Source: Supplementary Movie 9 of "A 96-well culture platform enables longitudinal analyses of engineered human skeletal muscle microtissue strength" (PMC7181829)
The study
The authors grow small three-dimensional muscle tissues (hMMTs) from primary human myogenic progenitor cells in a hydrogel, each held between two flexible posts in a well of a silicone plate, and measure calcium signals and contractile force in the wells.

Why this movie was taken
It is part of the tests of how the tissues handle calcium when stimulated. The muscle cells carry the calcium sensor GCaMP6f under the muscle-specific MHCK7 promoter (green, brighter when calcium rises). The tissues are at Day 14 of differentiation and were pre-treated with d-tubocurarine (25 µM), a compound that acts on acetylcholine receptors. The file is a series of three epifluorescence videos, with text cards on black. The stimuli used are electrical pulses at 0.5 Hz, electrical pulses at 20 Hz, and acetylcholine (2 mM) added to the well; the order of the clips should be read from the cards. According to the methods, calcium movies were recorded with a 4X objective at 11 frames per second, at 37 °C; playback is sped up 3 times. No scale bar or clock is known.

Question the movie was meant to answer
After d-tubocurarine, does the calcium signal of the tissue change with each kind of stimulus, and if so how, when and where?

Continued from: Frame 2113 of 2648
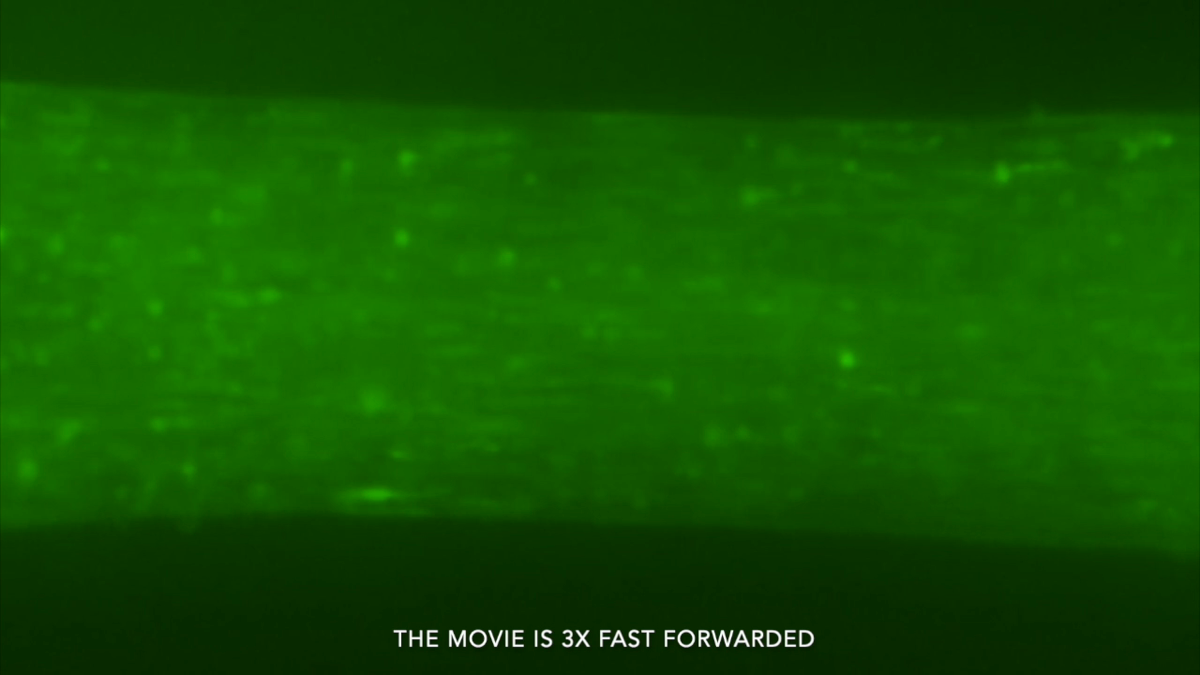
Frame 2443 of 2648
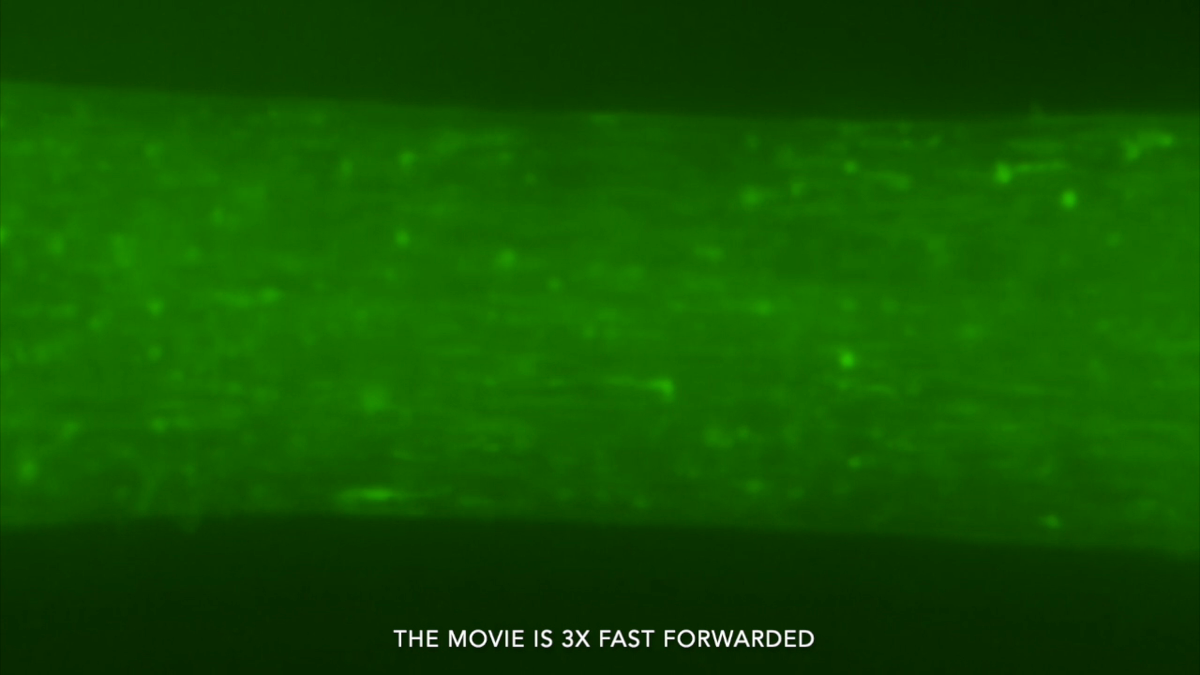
The calcium rise shifts along the tissue with acetylcholine still in the well. There is no second surge and the fibres do not shorten, but the half that responded first slowly dims, while the other half creeps up as more thin fibres and small cells brighten there. The background stays level, so this drift reports calcium. It fits a weak receptor drive that d-tubocurarine keeps mostly below threshold, with late arrival of acetylcholine in the second half as one guess; spontaneous activity is another. Electrical pulses drew far larger, strip-wide releases in the earlier clips.

Small cells account for the sharpest activity. The elongated cell at the margin dims and relights twice, while a bright round cell inside the strip fades and later recovers, out of step with it. Two small cells in the late half flash repeatedly, one of them at shortening intervals. Such cycles are probably intrinsic store release and refilling, or spontaneous firing. Neighbouring fibres do not follow them.

A short fibre with a rounded end brightens gradually and stays bright, and a new round cell lights up late. Both could be delayed acetylcholine effects, such as slow calcium entry, but isolated activity explains them equally well.

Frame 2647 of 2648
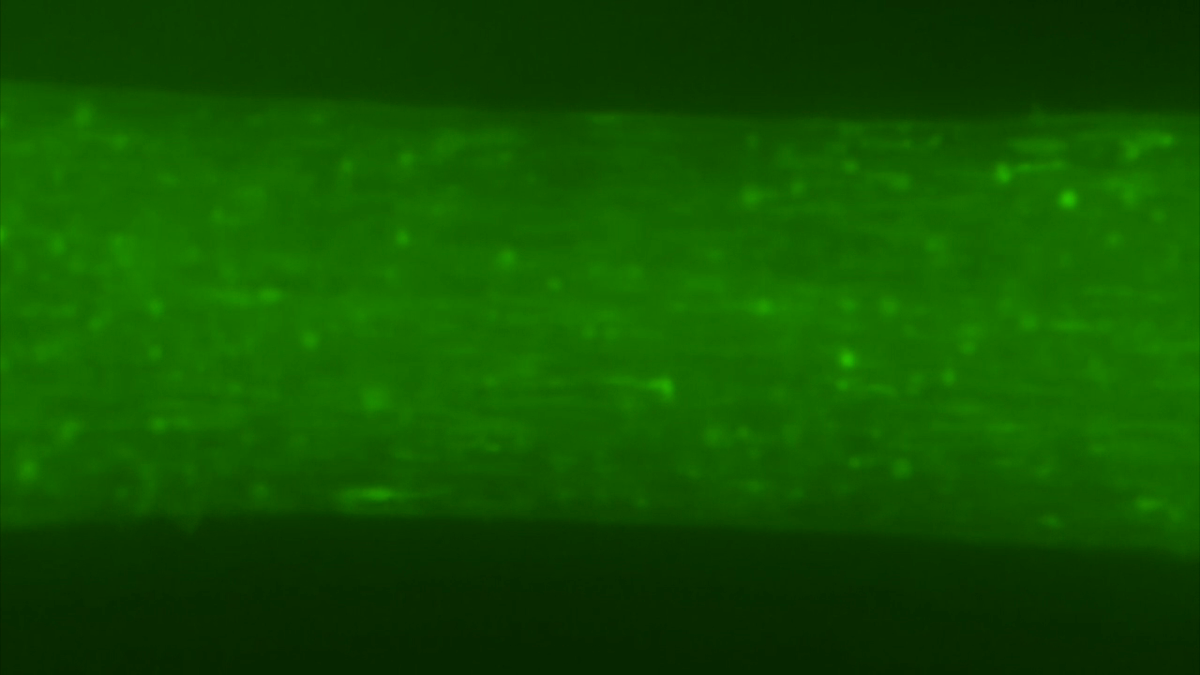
The myotubes end the movie with only a weak calcium rise and acetylcholine still present: GCaMP6f shows no tissue-wide surge, and the tissue does not shorten. The half that responded first keeps dimming, while thin fibres and small cells toward the other end brighten a little more, so low-level recruitment continues there, by receptor drive or spontaneous release.

Small cells carry the clearest activity. One round cell begins to flash and does so four times. A neighbour flashes about eight times, at intervals that shorten from about 35 to 20 frames, and the elongated margin cell dips and recovers once more. Because they are out of step, each probably cycles its own store release and refilling, without a shared excitation. Another round cell stays lit, suggesting slower clearance or continued calcium entry.

Overall, direct electrical excitation drove strong release throughout the visible strips, while acetylcholine gave only a small, patchy rise that faded slowly and shifted along the strip. That contrast fits block at the nicotinic receptor, but the clips show different regions or tissues, and without an undrugged acetylcholine clip this movie cannot measure the block or exclude desensitisation or poor acetylcholine delivery.

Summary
The strips are aneural human muscle: aligned myotubes in which sarcolemmal depolarisation opens RyR1 through Cav1.1, and SERCA then clears the calcium, which GCaMP6f reports. Times are frame numbers, as the movie has no clock. The three clips do not show the same cells, so they are different regions or tissues. Under d-tubocurarine, 0.5 Hz pulses gave eight strip-wide transients about 39 frames apart (frames 391-691), with incomplete recovery between them and near-full recovery by 736. In the 20 Hz clip (about 866-1626), five trains each gave an abrupt strip-wide rise, a plateau and clearance. The tissue shortened by about 6-8% during the trains in which this could be measured and relaxed with the signal. Peaks ran down mildly: the unclipped halo beside the strip rose about 16% less in the fifth train than the first. Field pulses probably excited the sarcolemma directly, bypassing blocked receptors. In the acetylcholine clip, the tissue began quiet (1801). After the captioned addition (about 1841-1871), thin fibres and small cells brightened in one half from about 1891, peaking near 1931. The fibres then dimmed, but a weak rise lasted to 2647, slowly shifting toward the other half, while small cells flashed out of step.

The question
Yes for both electrical stimuli: calcium rises across the whole strip, one transient per interval at 0.5 Hz and a sustained plateau at 20 Hz. Saturation hides the true 20 Hz peaks, and new pictures come too slowly to resolve single 20 Hz pulses. Acetylcholine gave a delayed, patchy and weak rise (from about 1891), with no visible contraction. This fits nicotinic block that spares direct excitation. This movie has no undrugged clip, but in the paper's Movie 8 an untreated Day 14 tissue answers acetylcholine with an almost immediate strip-wide rise that reaches saturation and is still well above rest at the end. The mean rise here is about a tenth of that or less, so the block is strong but not complete. The comparison is between different tissues, so poor delivery, desensitisation or disturbance from adding liquid may still contribute. In related human nerve-muscle co-cultures, the same drug dose reduced nerve-driven calcium signals and stopped contraction (PMC6516829).

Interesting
1. Small cells flicker out of step with each other, both between trains and after acetylcholine; one sped up from about 95 frames between flashes (2241-2336) to about 20 (by 2631). They could be immature or unfused muscle cells cycling their own stores. I am confident of the independent activity, but not of cell identity. Confocal imaging with myogenin and myosin staining, plus ryanodine or thapsigargin, would test this.

2. A weak rise outlasted the first acetylcholine response and moved toward the other half, and several round cells stayed bright. Partial receptor drive, slow clearance or fetal-type receptors that drug or desensitisation silences poorly could explain it. I am fairly confident of the rise, because it remains above the level before acetylcholine under matched background light, but not of its cause. Vehicle addition, calcium-free medium, a higher drug dose and receptor labelling would separate these.

3. Peak calcium signal fell mildly over five trains. The paper's Movie 7 shows a similar decline in an untreated Day 14 tissue, so the drug is not needed for it. Store depletion or sensor bleaching are possible; caffeine-evoked release and unstimulated illumination controls would tell them apart.

